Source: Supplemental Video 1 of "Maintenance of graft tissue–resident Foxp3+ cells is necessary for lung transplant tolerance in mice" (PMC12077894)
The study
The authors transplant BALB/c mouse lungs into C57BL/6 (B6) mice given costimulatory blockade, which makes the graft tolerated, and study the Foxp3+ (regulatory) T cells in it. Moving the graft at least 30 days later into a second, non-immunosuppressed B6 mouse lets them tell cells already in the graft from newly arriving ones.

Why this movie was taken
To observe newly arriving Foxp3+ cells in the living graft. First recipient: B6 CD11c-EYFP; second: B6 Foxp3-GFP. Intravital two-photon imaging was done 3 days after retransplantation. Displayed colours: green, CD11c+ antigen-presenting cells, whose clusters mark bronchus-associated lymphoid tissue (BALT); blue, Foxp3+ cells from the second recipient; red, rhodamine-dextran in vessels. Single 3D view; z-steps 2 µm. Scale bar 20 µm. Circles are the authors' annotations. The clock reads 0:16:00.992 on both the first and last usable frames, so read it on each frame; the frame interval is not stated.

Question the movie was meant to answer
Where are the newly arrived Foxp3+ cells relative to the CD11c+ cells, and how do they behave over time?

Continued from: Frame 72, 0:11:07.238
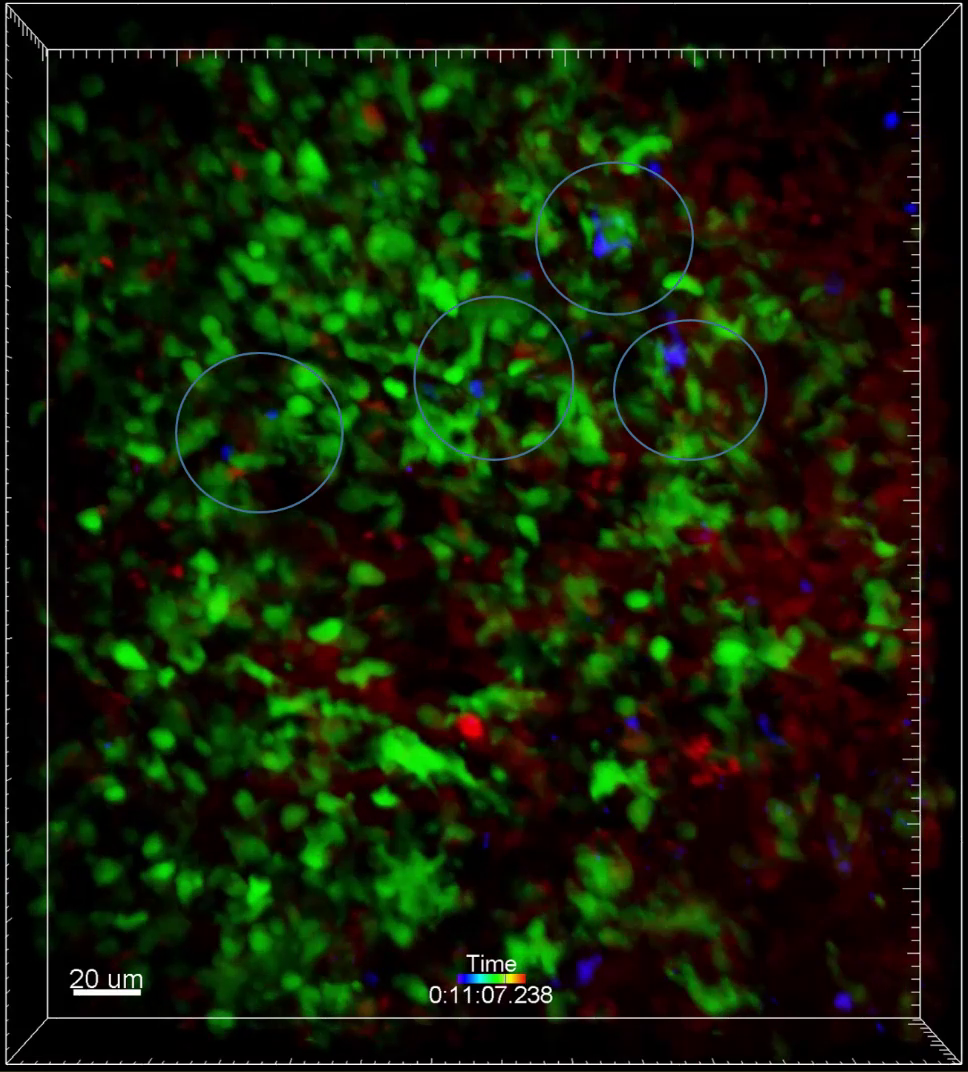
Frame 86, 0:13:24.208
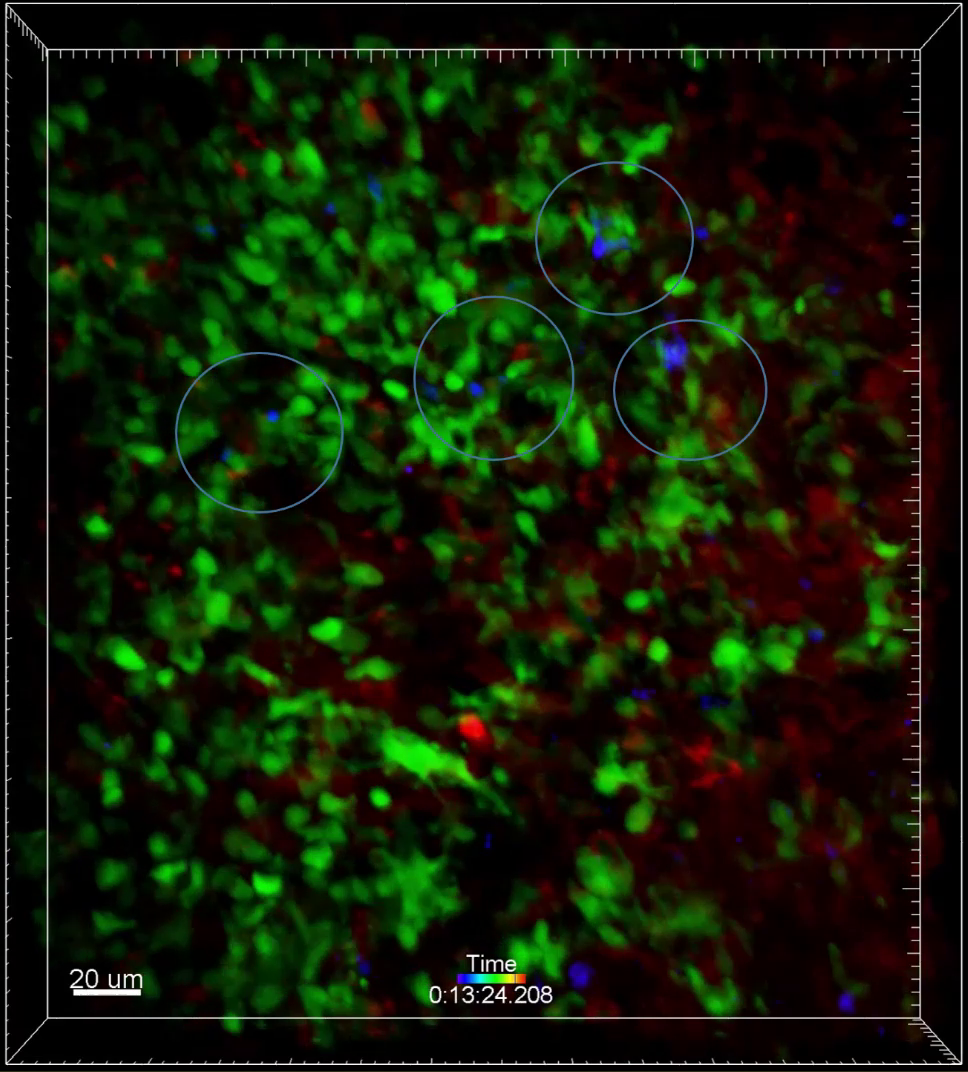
Foxp3+ cells stay at the two main sites beyond thirteen minutes, and a crawling one completes a circuit of its partner. In the uppermost circle Foxp3 signal still wraps the side and base of the CD11c+ cell, whose outline becomes more irregular, so contact seems to adjust without breaking. In the circle below, the outer extension shrinks while the main body broadens, and its gap from the CD11c+ cell beneath widens to about 4 µm. Single Foxp3+ cells in the central and leftmost circles hold position, and a dimmer second signal persists in the central one.

The cell at the rounder CD11c+ cell moves from its underside round the far side and over the top, then leaves after about four minutes against it. This is probably mobile antigen scanning without arrest. A second Foxp3+ crawler approaches from where CD11c+ cells are sparse, so the two close from about 40 to 20 µm apart.

A Foxp3+ cell at the edge of the uppermost circle fades, and about 20 seconds later one appears roughly 24 µm away, then stays for a minute. That gap is too large for crawling, so these are probably different cells. A curled CD11c+ cell beside the lower circle breaks into smaller profiles, by retracting processes or shifting in depth.

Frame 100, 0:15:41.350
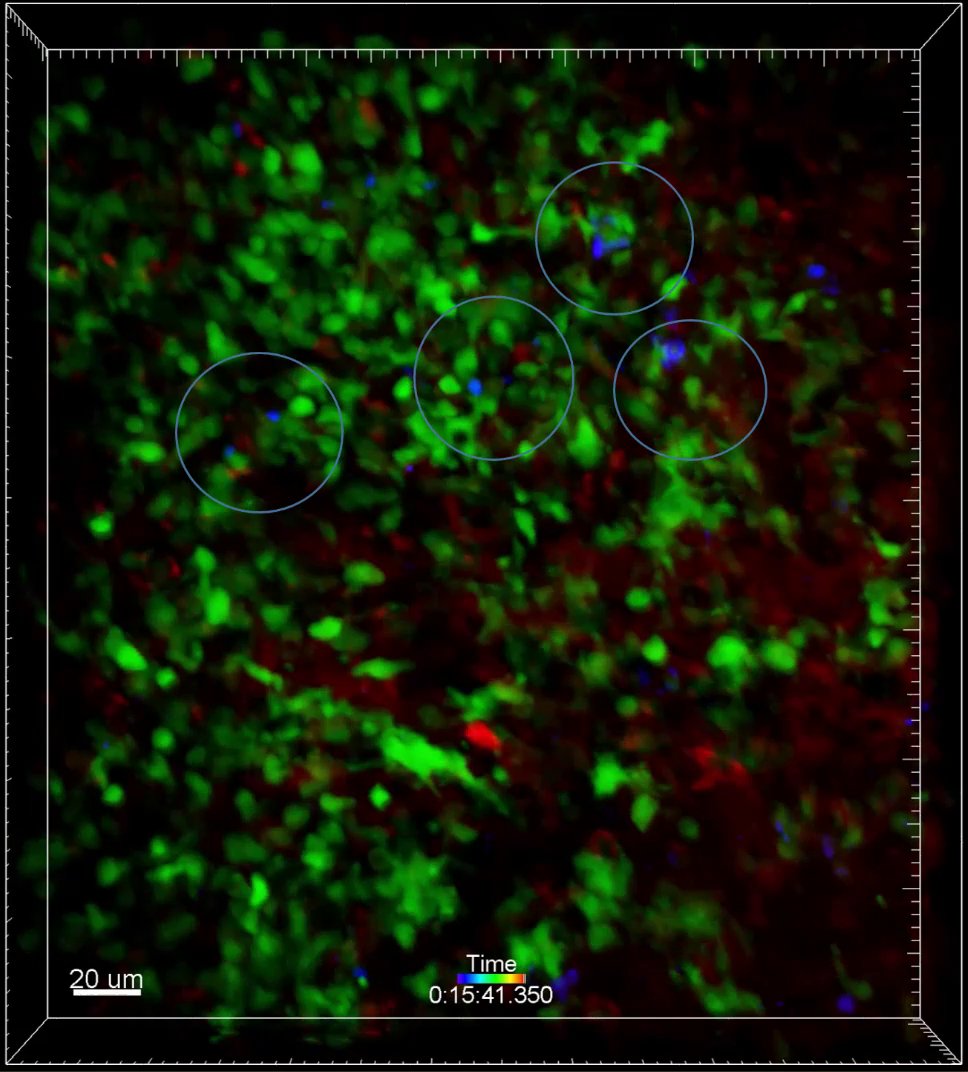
Foxp3+ cells are still held at the main sites after nearly sixteen minutes, while free-moving ones find each other and a new CD11c+ cell. In the uppermost circle Foxp3 signal hooks around a small CD11c+ profile, and the group below stays compact. Either cells are reshaping a lasting contact, or several are sharing the site. Two Foxp3+ cells in the leftmost circle and one in the central circle also stay put; the dimmer one there drifts to the circle's edge.

Lower in the graft, the two Foxp3+ crawlers close from about 20 to 8 µm apart within a minute and join as a thin body, then dim and part again to about 9 µm. They probably met briefly and moved on, partly in depth.

The Foxp3+ cell beside the uppermost circle thins and moves about 12 µm in a minute, then stops against a CD11c+ cell at the circle's edge. This is probably the clearest approach ending in contact, if it is one cell throughout. Farther out, one Foxp3+ cell vanishes as another appears about 23 µm away and remains for at least 40 seconds, too far for crawling but too settled for simple passage in blood.

The branched CD11c+ cell below the lower group sharpens into a star, consistent with dendritic-cell probing.

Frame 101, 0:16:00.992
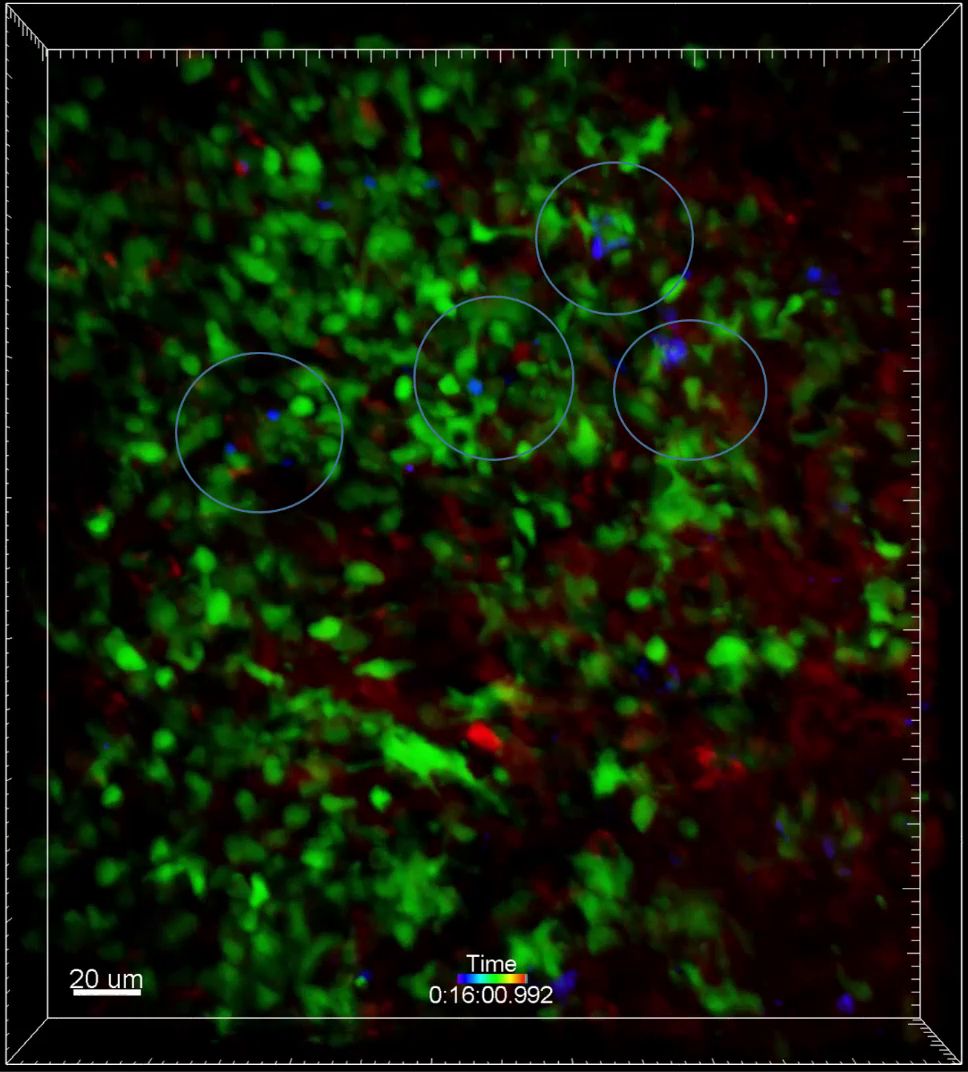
Foxp3+ cells end the recording still held beside CD11c+ cells. In these 20 seconds the two main groups neither move nor clearly change shape, so both sites have been occupied for sixteen minutes. That is far longer than a passing touch and favours retention by adhesion or antigen recognition. The lower group has nevertheless left one CD11c+ neighbour along the way, so the hold need not depend on a single partner. Whether the same cells stayed throughout, and whether they signal to their partners, remains unproven.

The Foxp3+ cell that reached the CD11c+ cell at the edge of the uppermost circle stays against it, for about a minute so far. The two crawlers that met lower in the graft remain apart. Around these sites turnover continues. A dim third Foxp3+ signal appears in the leftmost circle beside two stationary cells, probably moving through depth. Among the upper CD11c+ cells, one Foxp3 signal vanishes while another appears about 11 µm away over a dextran-labelled profile. That is fast for crawling, so they may be different cells, or one carried in blood. The star-shaped CD11c+ cell keeps its arm.

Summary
In this tolerated graft, CD11c+ cells form a nearly stationary BALT scaffold that can display antigen, and regulatory T cells from the second recipient enter it and sample it. From 0:00 Foxp3+ signal forms two compact groups against CD11c+ cells, in the uppermost circle and the one below. Both sites stay occupied to 16:00 but remodel. The upper patch opens within minutes into a frame around its CD11c+ centre. The lower one shifts 6–7 µm, pulls away from the CD11c+ cell beneath it after 7:31, and stays against another on its flank. Small Foxp3+ signals in the central and leftmost circles also hold position, and one central neighbour closes onto its partner by 5:14. Other newcomers move at about 3–9 µm/min, with a burst above 15 µm/min in the first minute. One circles a rounder CD11c+ cell for about four minutes, then meets a second Foxp3+ crawler near 14:23 and parts from it. Another stops at a CD11c+ cell by 15:02. Adhesion or antigen recognition probably retains the dwelling cells, while others keep exploring in a stop-and-go way, as Foxp3+ cells do around dendritic cells in lymph node slices (PMC3767606).

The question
The movie answers partly. Newly arrived Foxp3+ cells lie among and against CD11c+ cells, and others are scattered where CD11c+ cells are sparse. The frames at 2:17, 6:32, 13:24 and 16:00 show prolonged association at the two main sites. The central signal, within about 2 µm at every time point, is the best case for one cell staying throughout. The frames from 6:32 to 15:41 show crawling, a mobile four-minute encounter and an approach. So sites are held for sixteen minutes while other cells move on. Molecular contact, cell identity within the groups and suppression of CD11c+ cells are not shown. Depth overlap, GFP–EYFP spectral mixing and a 40% fall in CD11c signal limit the contact claim. Many small Foxp3-channel specks never move and may not be whole cells. Chosen circles cannot give the fraction engaged.

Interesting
1. One Foxp3+ cell near the lower edge stays within about 2 µm from 0:00 to 16:00, where CD11c+ cells are sparse. Arrest may therefore need no CD11c+ partner; stroma, vessels or unlabelled cells could hold it. The arrest is fairly certain, its cause unknown. Test by labelling stroma and MHC II and comparing arrest with distance to CD11c+ cells.

2. Foxp3 signal in the uppermost circle opens into a hook around a CD11c+ profile and loses about two-thirds of its strength, more than the field. This could be one spread cell, several sharing a partner and partly leaving, or material taken up by it. Confidence is low to moderate. Test with spectral unmixing, multicolour Foxp3+ cells, and blockade of MHC II or LFA-1.

3. A dextran-labelled body sits still, then one appears about 45 µm away along a dextran-filled band. It may be a dextran-loaded cell that lodged in a vessel and was released by flow, or two bodies. Confidence is low. Test with faster imaging, an endothelial label and a myeloid marker.

